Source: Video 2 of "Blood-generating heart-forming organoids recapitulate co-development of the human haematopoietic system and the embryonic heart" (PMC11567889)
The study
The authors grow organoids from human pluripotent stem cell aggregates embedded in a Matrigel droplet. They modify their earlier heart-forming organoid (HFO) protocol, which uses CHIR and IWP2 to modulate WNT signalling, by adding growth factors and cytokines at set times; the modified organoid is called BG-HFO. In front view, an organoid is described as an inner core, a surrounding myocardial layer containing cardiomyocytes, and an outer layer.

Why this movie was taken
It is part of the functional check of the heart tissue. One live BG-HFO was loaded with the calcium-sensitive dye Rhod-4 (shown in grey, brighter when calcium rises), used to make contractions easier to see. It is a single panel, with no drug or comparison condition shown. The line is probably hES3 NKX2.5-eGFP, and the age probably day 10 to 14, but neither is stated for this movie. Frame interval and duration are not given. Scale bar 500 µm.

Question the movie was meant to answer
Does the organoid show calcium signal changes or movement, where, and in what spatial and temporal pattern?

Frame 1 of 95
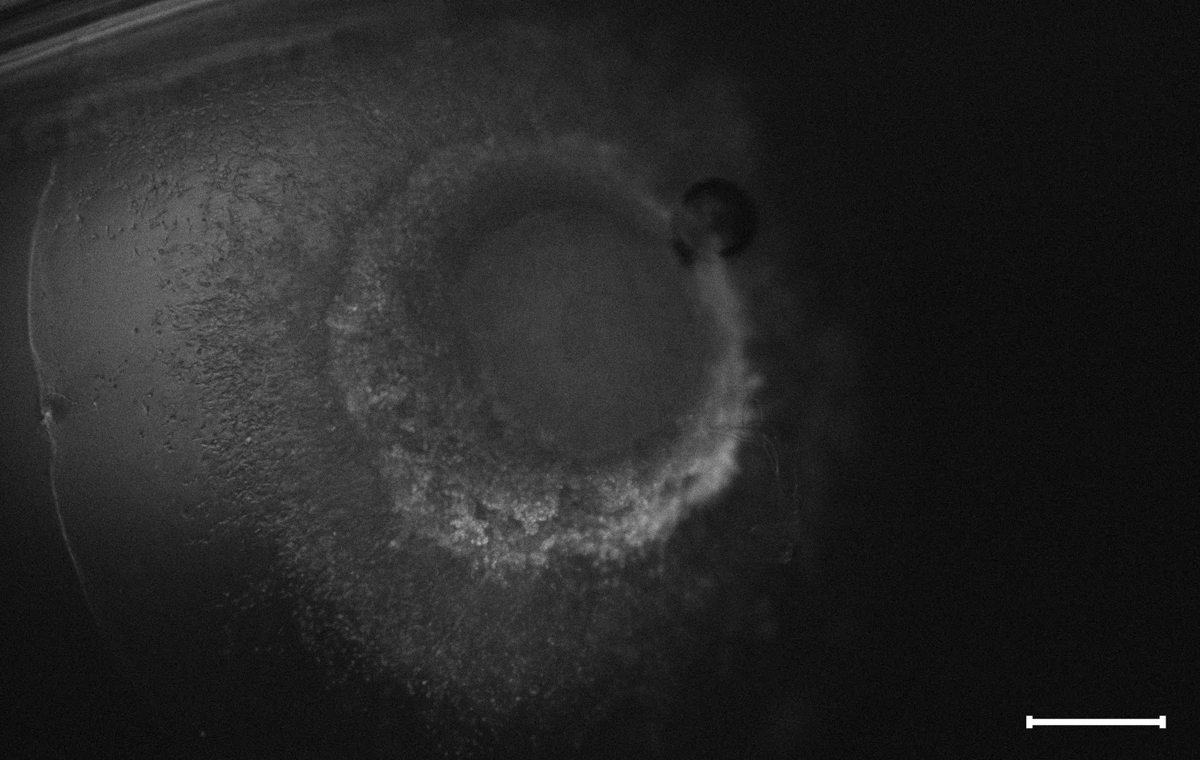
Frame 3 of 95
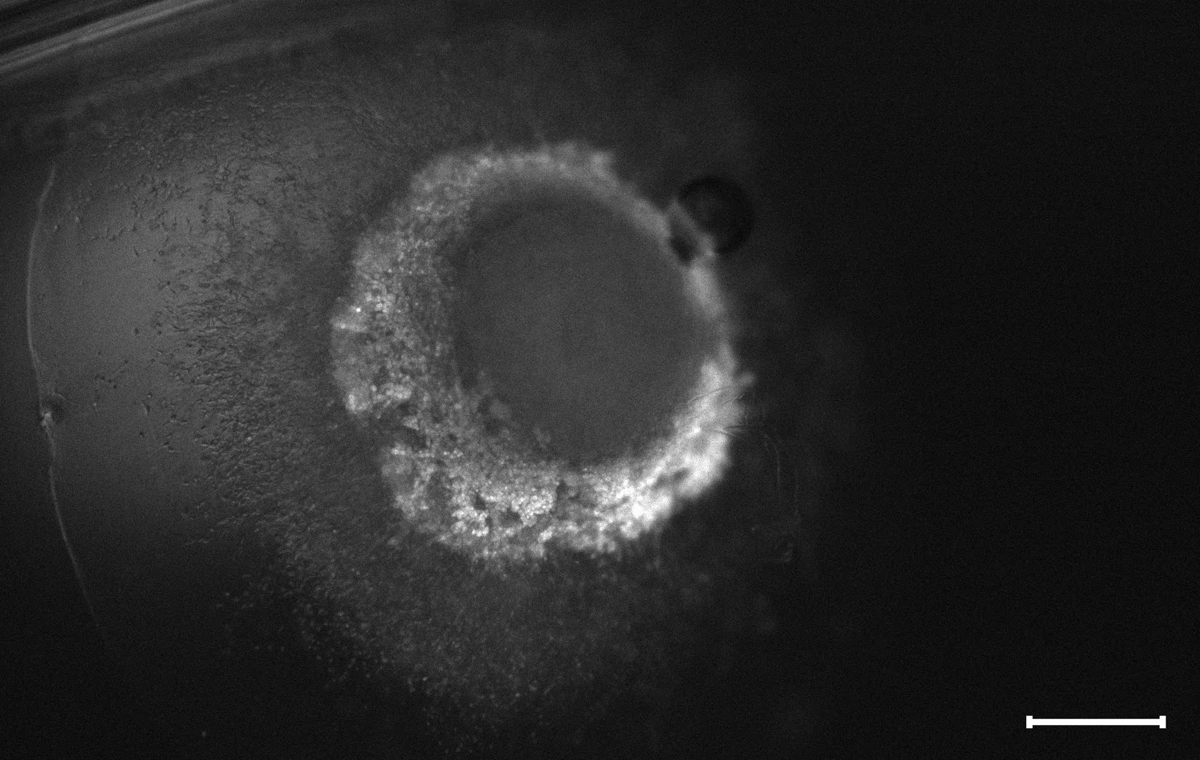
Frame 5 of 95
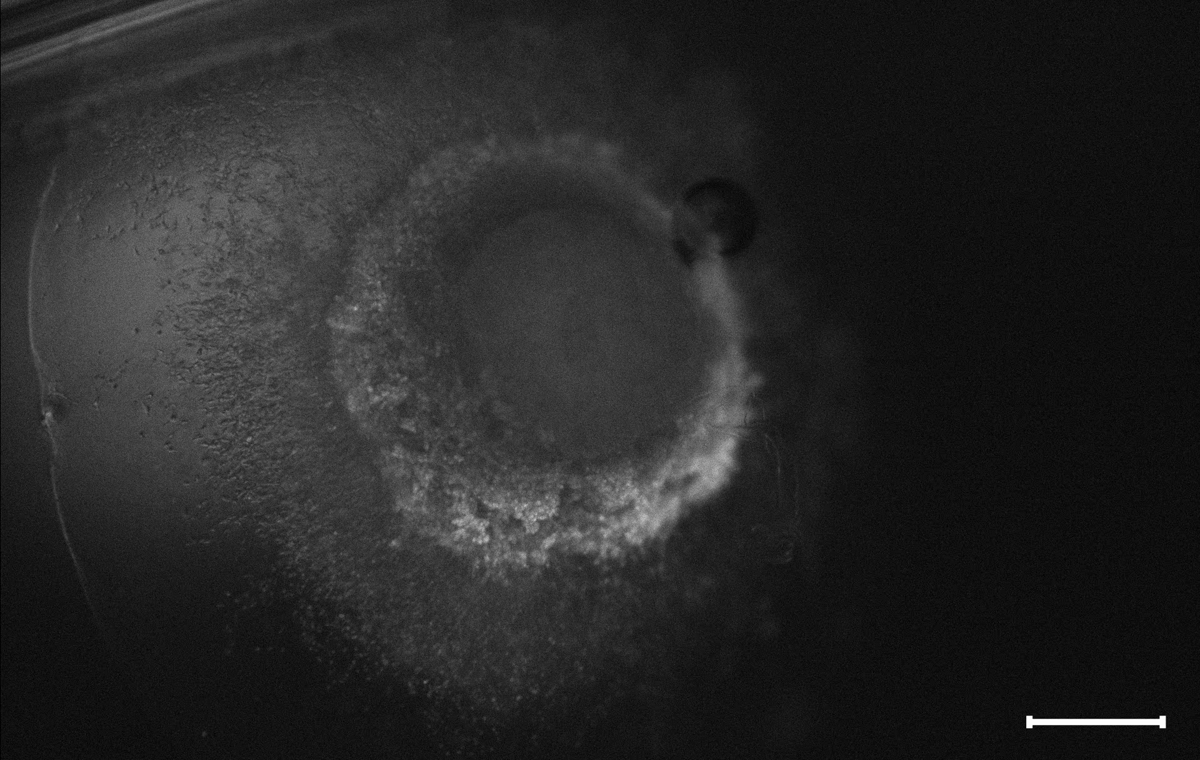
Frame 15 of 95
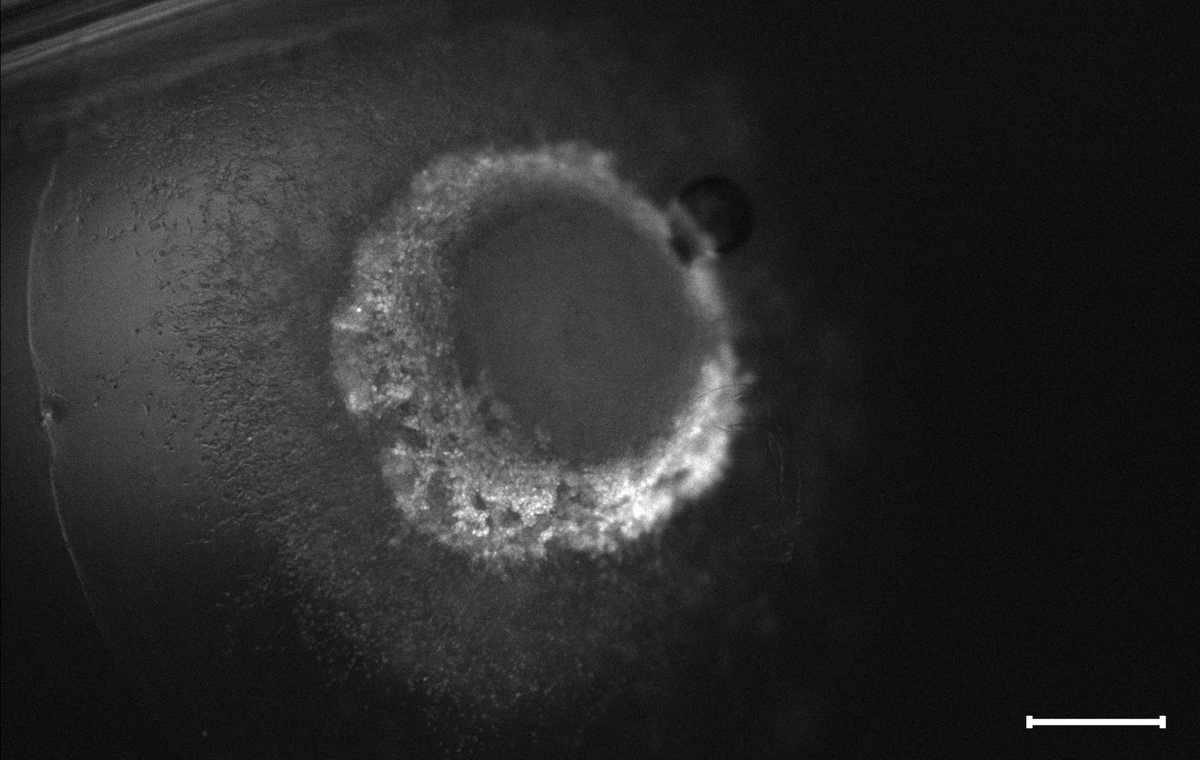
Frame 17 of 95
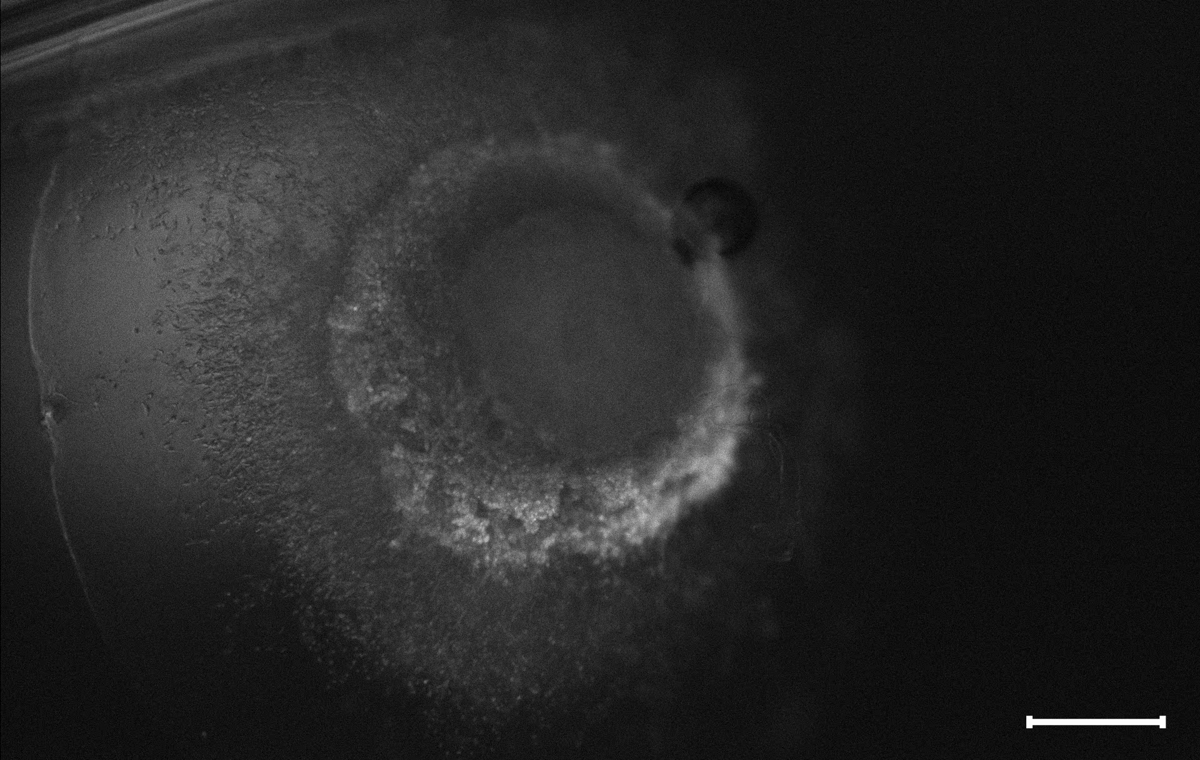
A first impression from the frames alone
One myocardial arc always recovers last, by far more than its start delay. At every beat followed through recovery, the broad band and the arc beyond the attached body clear calcium first while the brightest arc is still near its peak (frames 30-32, 38-40, 70-71, 76-77, 84-86, 93-95). By my earlier notes the arc starts about a tenth of a frame late but reaches half recovery about half a frame late, after both short and long rests. Late arrival therefore explains only a small part. Inference: the ring may hold electrically coupled sectors with different action potential duration or calcium removal, which would suggest regional cardiomyocyte identity or maturity in an organoid patterned without imposed asymmetry. Dye load, tissue thickness and local wall motion are not excluded as contributors.

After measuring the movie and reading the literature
One side of the organoid relaxes late
In a lab-grown heart organoid whose ring seems to beat all at once, one side kept its calcium signal longer than the opposite side on 12 of 12 beats and also relaxed later, and one other organoid filmed the same way was lopsided in a similar manner.

What could not be tested comes first: this file has no voltage signal, contraction block, pacing or staining, so the cause of the effect is open.

What is seen is firm for one organoid. Its ring beats twelve times at irregular intervals. On 12 of 12 beats the lower-right arc reaches half-recovery after the broad left band, by 0.68 frame on average (SD 0.08), and the thin wall beside the attached body by 0.76 frame. The arc beyond that body nearly follows the band (+0.07). The arc starts only 0.1-0.2 frame late and the thin wall not at all, within the limits of a one-to-two-frame upstroke. Two corrections to the first reader: the slow sector is wider than the brightest arc, and its last decay is not slower. The tails run parallel; decay simply starts later.

The first reader's concerns were tested where possible. Giving every part of the ring the same calcium time course and the measured motion produced no lag (-0.06 to 0.00 frame, 0 of 12 beats), so in-plane motion is not the cause. Dim and bright arc pixels lag equally, and the arc is below the band on the rise and above it on the fall, which a saturating dye would not give. The wall, read without dye, relaxes 0.56 frame later in the arc, again on 12 of 12 beats.

Some measurements go against a simple account. In the thin wall the motion lag is only 0.21 frame. A low-pass filter, as heavy dye buffering would give, imitates the arc trace fairly well. The late sectors also move most, so load could be cause or consequence.

SV1, the other synchronous organoid, also has a late sector on 4 of 4 beats, partly because it starts later. The propagating organoids SV3 and SV5 do not decide the matter: their sectors differ by 8-13%, and the pattern depends on the method. The clear count is therefore two organoids.

I think a longer systolic calcium signal in one sector is the best reading (65%). Longer action potentials are inferred, regional identity is untested. The paper says only 'synchronous' and gives beat rates and patch clamp of dissociated cells; none of the figures opened maps recovery. PMC4700458 already showed regions of long and short action potentials inside hESC-derived clusters. What remains new is the case: a ring-shaped organoid, in calcium and motion together. Next: voltage-calcium imaging with contraction blocked and pacing from both sides, then staining of the mapped sectors.

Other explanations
Mechanical load or stretch prolonging calcium in a freer wall, about 13%: arc and thin wall move 9-11 px, band 4 px; but the top moves 8 px and recovers early. Direction of cause untested.
Dye buffering or heavier loading, about 10%: low-pass fit is fair and not excluded by shape; brightness-matched pixels and the arc's wall motion speak against it. Needs a ratiometric or low-affinity dye.
In-plane motion artefact, about 2%: tested by the synthetic control and fails. Out-of-plane motion and mixing of depths, about 5%: not testable in wide-field.
Late arrival only, about 2%: would shift rise and fall equally; 0.1-0.2 versus 0.68, and about 0 versus 0.76.
Saturation or clipping, about 3%: rise/fall asymmetry and unsaturated pixels oppose it.
Camera read-out or codec delay: would shift rise as much as fall; not seen.

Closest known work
PMC4700458 (opened): voltage mapping of 32 hESC-derived cardiac clusters at fixed pacing; separate millimetre-scale regions of long and short action potentials inside one cluster (14 of 32 with both groups in the two-group analysis, 29 of 32 with two or three groups in the three-group analysis). Same: neighbouring regions with different duration in one human stem-cell-derived tissue. Left as new: a sector in a self-organised ring-shaped organoid, in calcium and wall motion on the same beats.
PMC8192303 (opened): parent HFO paper; circular and wave calcium patterns, no regional duration.
PMC10716495 (opened): heart organoids with atrial-, nodal- and ventricular-like single-cell traces; no duration map in the passages read.
PMC4161048 (listing only): chamber-specific voltage and calcium in zebrafish heart.

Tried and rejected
Slower final calcium removal in the arc: tails parallel. Brightness or saturation as cause. Motion artefact: synthetic control; unregistered pixel maps do show false rims at the wall edges and were not used for effect size. Dependence on preceding rest: none. My earlier statement that propagating organoids are more even: withdrawn, since after registration they show 12-13% spread, slow sector longer in 9/9 and 12/12 beats, though these are selected extremes. Beat-to-beat change in rise order: too few upstroke frames. Absolute time: frame interval unknown; at the paper's 17-46 beats per minute the lag would be roughly 0.1-0.3 s, inference only.

